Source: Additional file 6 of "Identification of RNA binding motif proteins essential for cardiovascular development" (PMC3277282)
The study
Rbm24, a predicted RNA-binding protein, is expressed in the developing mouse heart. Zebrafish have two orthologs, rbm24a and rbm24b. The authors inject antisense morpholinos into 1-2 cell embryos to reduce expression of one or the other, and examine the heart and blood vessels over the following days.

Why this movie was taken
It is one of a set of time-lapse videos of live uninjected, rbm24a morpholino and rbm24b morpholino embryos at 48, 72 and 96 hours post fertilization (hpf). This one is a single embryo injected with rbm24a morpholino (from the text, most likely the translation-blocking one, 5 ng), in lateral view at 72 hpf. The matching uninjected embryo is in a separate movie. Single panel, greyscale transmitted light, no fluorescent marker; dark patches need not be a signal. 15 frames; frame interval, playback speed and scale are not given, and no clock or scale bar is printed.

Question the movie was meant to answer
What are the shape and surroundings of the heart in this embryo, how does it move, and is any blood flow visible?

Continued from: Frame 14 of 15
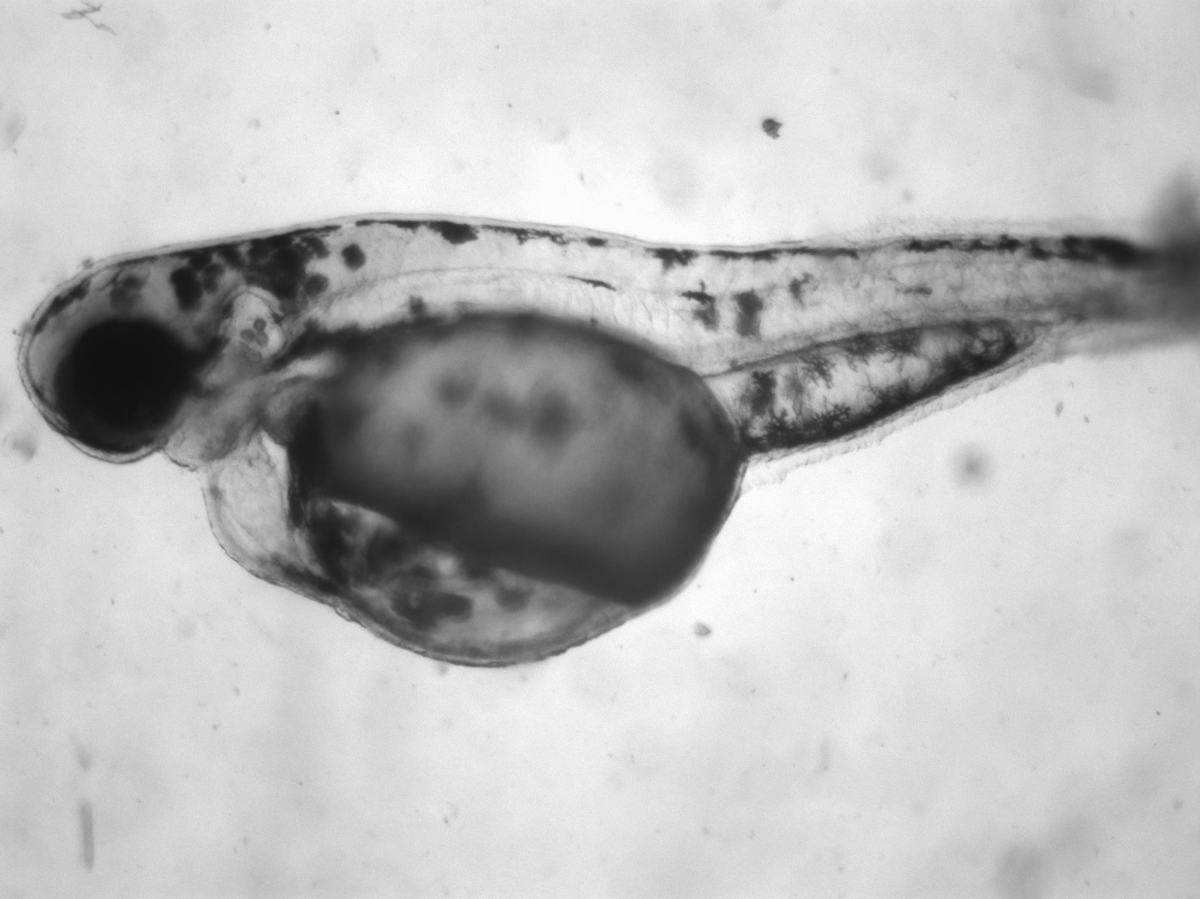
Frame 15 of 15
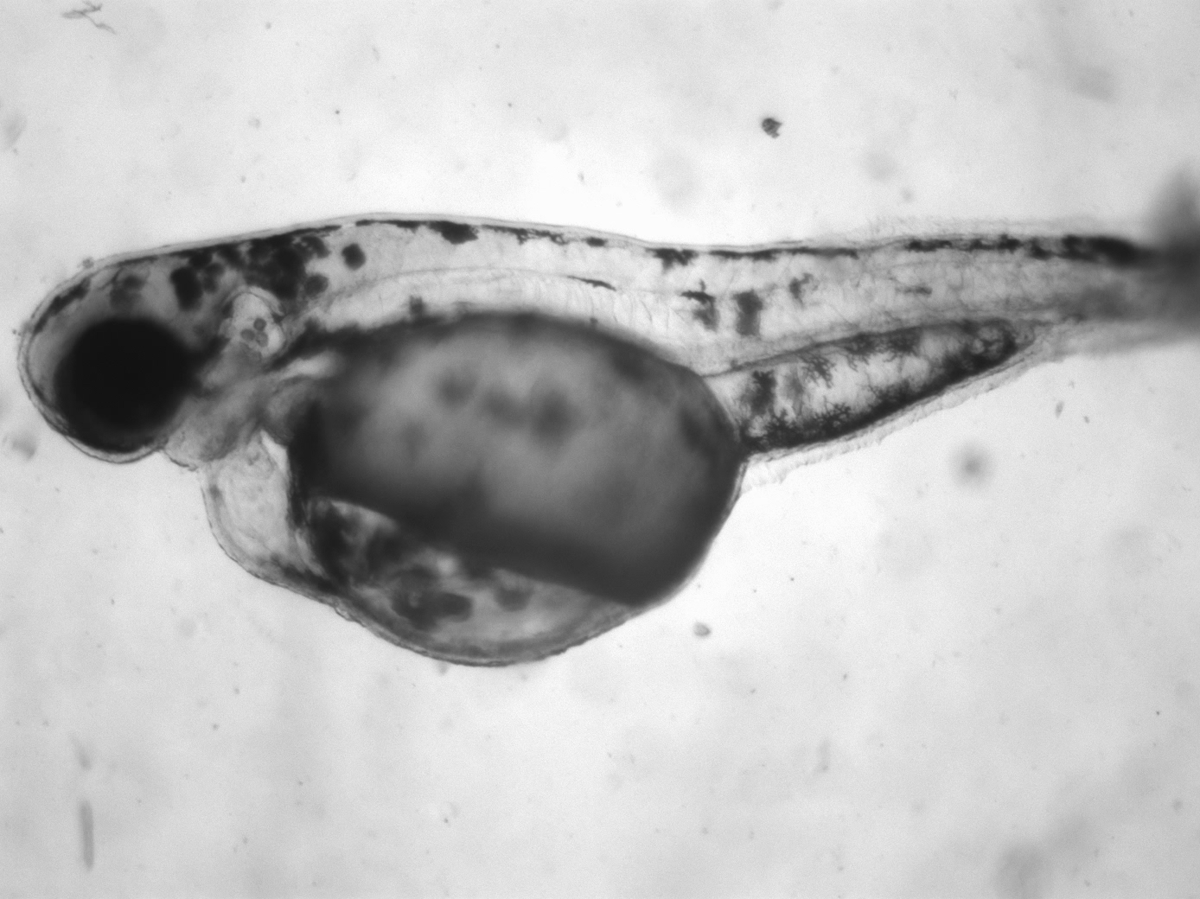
The heart begins to widen again: the narrow, slanting outline of the previous frame partly opens toward the sac and the yolk, and dark flecks reappear in its middle. This half-open shape closely repeats the one seen five frames earlier, so the movie ends with the heart partway between its narrow and wide phases. Repeated return to the same few shapes establishes a heartbeat of small excursion. Rate and rhythm remain unreadable, and the contributions of atrium and ventricle can only be guessed.

Blood still shows no movement over the yolk or beneath the notochord. The ventral dark patches have altered a little in outline since the start, but slowly and smoothly; markings on the yolk have crept dorsally over the same time, so the embryo is probably rolling slightly. Neither change follows the heartbeat. The heart thus appears straight, thin-walled and distended within a swollen sac, contracting without visible circulation. Reduced Rbm24a could weaken the contractile machinery, but impaired vessels, too few blood cells or the oedema itself could also contribute. Attributing the defect to Rbm24a needs a test of morpholino specificity as well as the uninjected embryo.

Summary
In a 3-day zebrafish, the atrium should fill from veins crossing the yolk and the ventricle should drive blood into the aortic arches. In this rbm24a morpholino embryo, a pale, thin-walled, distended heart lies as one straight body between the jaw and the ventral yolk, inside a swollen pericardial sac; fluid also separates ventral skin from yolk. All of this is present by frame 1 and persists. The heart beats: its outline is narrow and slanting in frames 1, 5 and 14, wide in frames 2-3, 6-8 and 11-13, rounded with its lower end drawn up in frames 4 and 9, and half-open in frames 10 and 15. Head and jaw do not move with it. No travelling blood is visible. Frame numbers are the only time base, and several beats could pass between frames, so heart rate is unknown.

The ventral dark patches keep their outlines from frame to frame and change only slowly and smoothly over the whole movie. Yolk markings creep dorsally at the same time, so a slight roll of the embryo probably explains both. This does not demonstrate circulation.

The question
Largely answered. The surroundings are clear in every frame: pericardial oedema and fluid beneath the yolk. The heart is a single broad, elongated outline without a compact loop; in the uninjected embryo of the same age the heart is small and compact beneath the pharynx. Motion is established by repeated return to the same shapes, with small wall excursions; rate and rhythm are unreadable. The lower end draws up in frame 4 just before the whole outline narrows in frame 5, which could be atrium then ventricle, but chambers cannot be separated. No directed blood flow is visible over the yolk or along the trunk. The same analysis of the uninjected embryo picks out moving blood in the axial vessels and many intersegmental vessels, whereas here the trunk beneath the notochord shows no more change than the background. Circulation of that strength is therefore absent, though very sparse cells or flow in out-of-focus tissue could escape. The movie alone cannot attribute the defect to Rbm24a; that requires specificity controls.

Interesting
1. Small dark flecks inside the heart change position from frame to frame, even in frames 6-8 when the outline stays wide. They could be folds of the thin wall, since their pattern partly returns with each phase, or a few blood cells moving to and fro without leaving. Confidence that they move is high, in their identity low. A gata1 red-cell reporter with a myocardial reporter, filmed fast, would distinguish trapped cells from wall texture.

2. Fluid lies beneath the yolk as well as around the heart, and the yolk mass is pushed dorsally with a flattened ventral face. This suggests wider fluid imbalance, from poor output, leaky vessels or impaired osmoregulation. Confidence in the fluid is high, in its cause low. Dye injected into the circulation would test leakage; comparison with a silent-heart (tnnt2a) embryo would show what heart failure alone produces.

3. The lower jaw is short and set back beneath the eye, whereas in the uninjected embryo it reaches well forward. This could mean delayed development, morpholino toxicity, or crowding by oedema. Reduced rbm24a also gives small eyes and, at higher doses, cardiac oedema in other work (PMC7909789), so the head defect need not follow from the heart; eye size cannot be judged here without a scale. Confidence in the jaw difference is moderate, in its cause low. Cartilage staining in stage-matched embryos, an rbm24a mutant and mRNA rescue would separate these.

